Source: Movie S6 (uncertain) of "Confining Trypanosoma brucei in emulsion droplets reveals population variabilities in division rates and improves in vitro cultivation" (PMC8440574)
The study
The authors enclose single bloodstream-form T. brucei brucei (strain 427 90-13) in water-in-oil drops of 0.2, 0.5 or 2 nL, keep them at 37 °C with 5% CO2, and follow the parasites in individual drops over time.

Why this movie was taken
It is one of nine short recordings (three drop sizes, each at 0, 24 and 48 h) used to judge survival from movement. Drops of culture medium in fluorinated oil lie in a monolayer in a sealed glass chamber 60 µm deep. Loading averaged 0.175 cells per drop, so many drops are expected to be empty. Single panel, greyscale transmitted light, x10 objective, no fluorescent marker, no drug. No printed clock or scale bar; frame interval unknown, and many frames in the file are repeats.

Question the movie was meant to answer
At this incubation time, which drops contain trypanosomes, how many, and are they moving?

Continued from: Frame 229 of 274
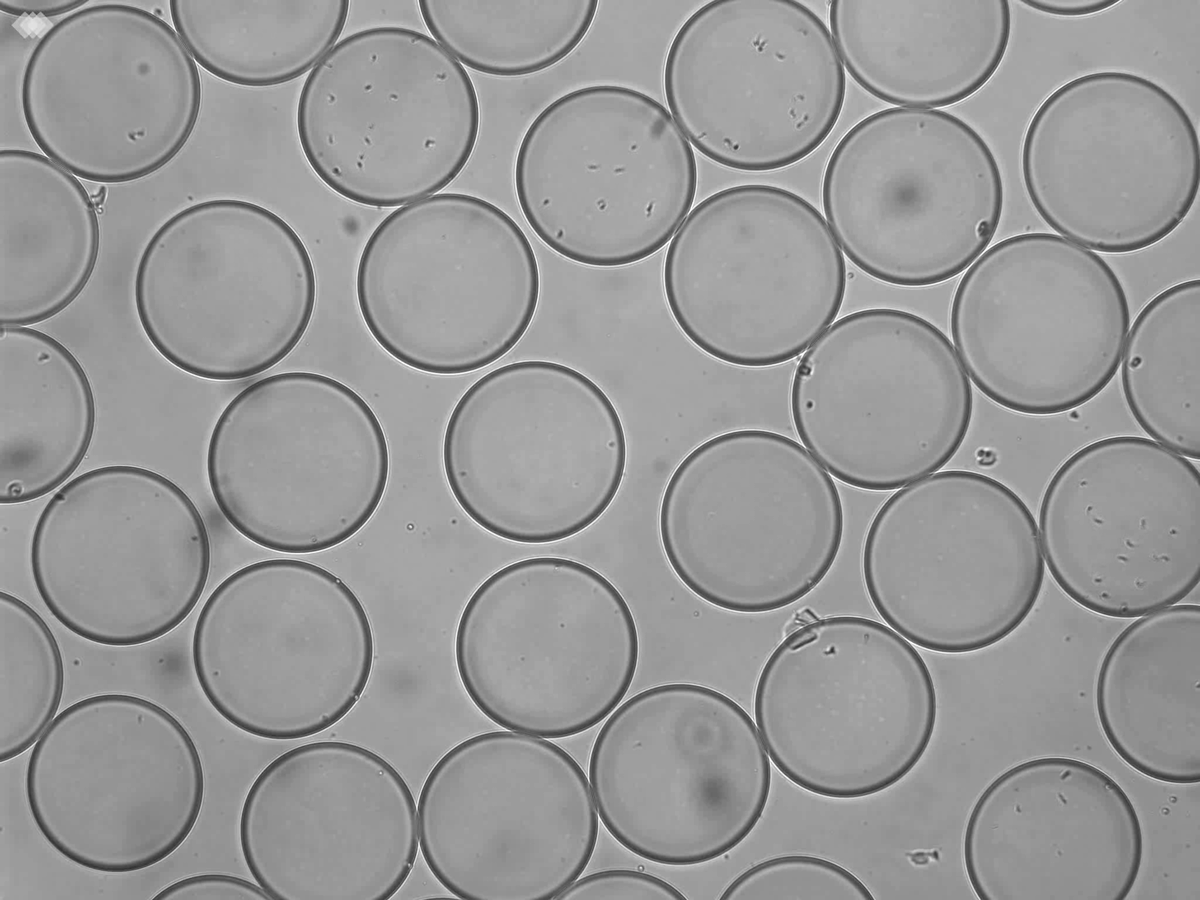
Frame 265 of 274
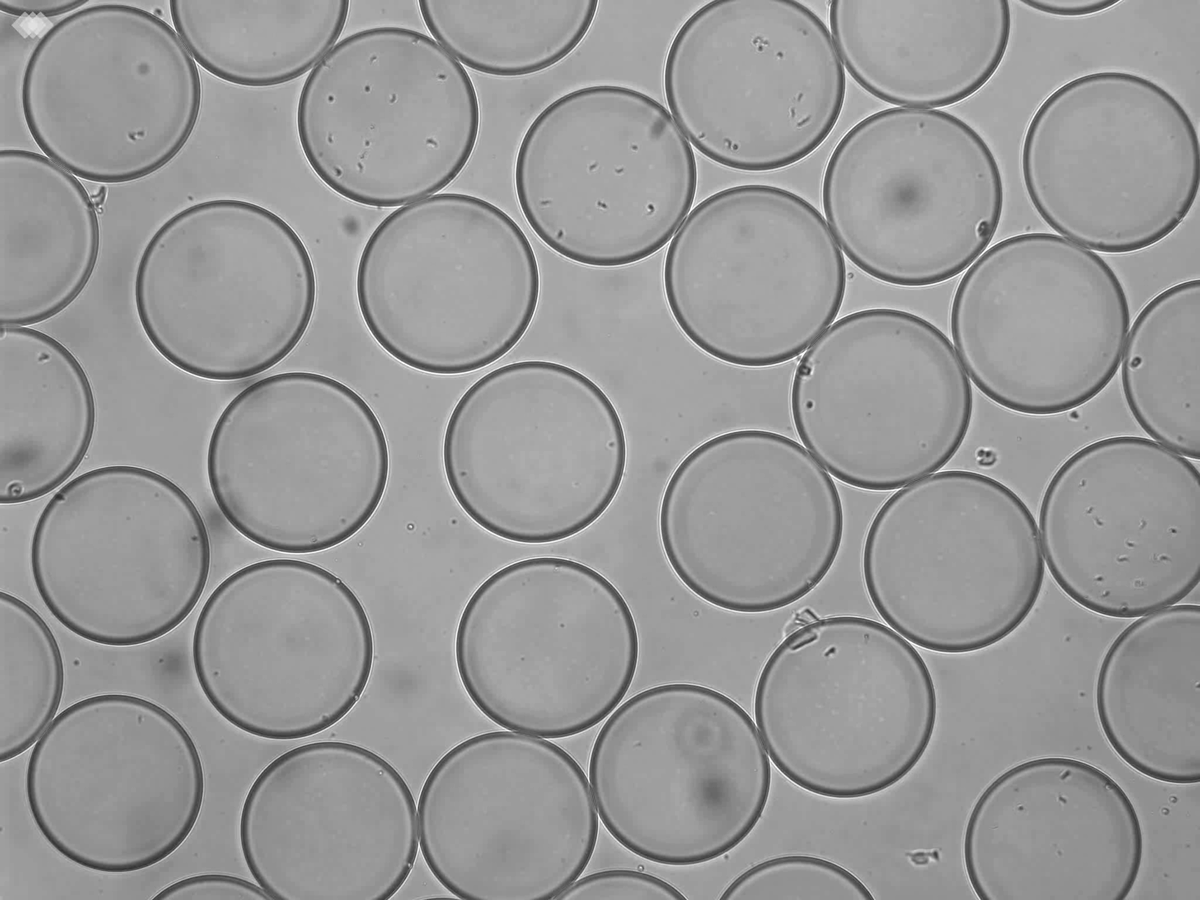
The trypanosomes go on flexing and turning in place up to almost the end of the recording, so weak net travel looks like a sustained state, with flagella still powered. In the middle upper drop, the long right-hand cell shortens into a compact, dark body with a faint tail around the middle of this interval and stays much shorter than before. A single cell folding, or tipping toward the viewing axis, explains this most simply. It weakens the chance-contact reading and gives no support to late cytokinesis, though joined daughters folded together are not excluded. The hooked cell below the centre also closes into a tighter bend, while its neighbours keep their places.

In the upper-right clone, slender bodies near the top of the drop become shorter spots or curls, and the right-hand clone changes its postures too. Near the lower right, the single cell uncurls from a compact bend into a rod, and the two cells of the neighbouring drop shorten and turn. The movie therefore supports motile parasites in six drops, without showing whether they can still divide. The upper-left pair has not moved at all, as dead cells or debris would behave.

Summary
Each sealed drop is a small culture in which a founder trypanosome and its descendants share finite glucose and accumulate waste. In bloodstream forms, glycolytic ATP powers dynein in the flagellum, whose beat bends the attached body. At frame 1, four drops held clones, six cells in one and about 11-14 in each of the others, and two lower-right drops held one and two cells. Other recordings show these same drops with single moving founders, so three or four divisions had already happened. From frames 1 to 265, cells in all six drops changed bend and orientation, while tracked cells stayed within about 4 µm of one spot. In the middle upper drop, a long cell about 20 µm in length turned from nearly level to upright by frame 157, and from frame 241 folded or tipped into a compact body. Immobile debris and drop edges argue against flow. Settling on a surface, tumbling in thin medium and weak beating could each explain the poor travel. No division or death was seen. The movie contains only 23 distinct exposures of unknown spacing, so neither elapsed time nor beat frequency can be given.

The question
The movie largely answers this. Six drops contain moving trypanosomes: about 11-14 in the left upper, right upper and right-hand drops, six in the middle upper drop, two in the lower-right drop and one in the drop next to it. Counts are approximate because curled, touching or dividing cells can be miscounted. The upper-left drop holds a pair that changes no more than debris; a moving cell was there at the start of incubation, so it had probably died. Other drops show no recognisable parasite, though hidden cells are possible. Drop size fits 2 nL. The time is probably 24 h: one recording of these drops shows mostly single founders, and in another the cells of the two sparse drops are motionless or gone, as expected later.

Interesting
1. Parasites bend strongly but barely travel, and founders alone in fresh medium did the same, staying within about 5 µm. Crowding or spent medium is therefore not needed; surface contact or tumbling is more likely. I am sure of the pattern, unsure of its cause, and the recording may be brief. High-speed imaging at several depths, in plain and thickened medium, could separate these.

2. Founders gave very different outcomes in the same medium: a probably dead pair, one cell, two cells, six, and a dozen or so. The large clones fit doubling about every 7 h, so the small ones lagged, stopped or lost cells. Confidence is moderate, since some founders may have been out of focus. Lineage tracking with cell-cycle and viability stains would show which.

3. The clones may be close to their ceiling. They already reach 3-7 million cells per mL, a density at which bulk cultures level off (PMC2781010), and the probably later recording of the same drops shows similar numbers rather than a further eightfold rise. Density signals, acid or depleted medium could each stop growth. The time order is inferred. Adding fresh medium or buffer to such drops would test this.

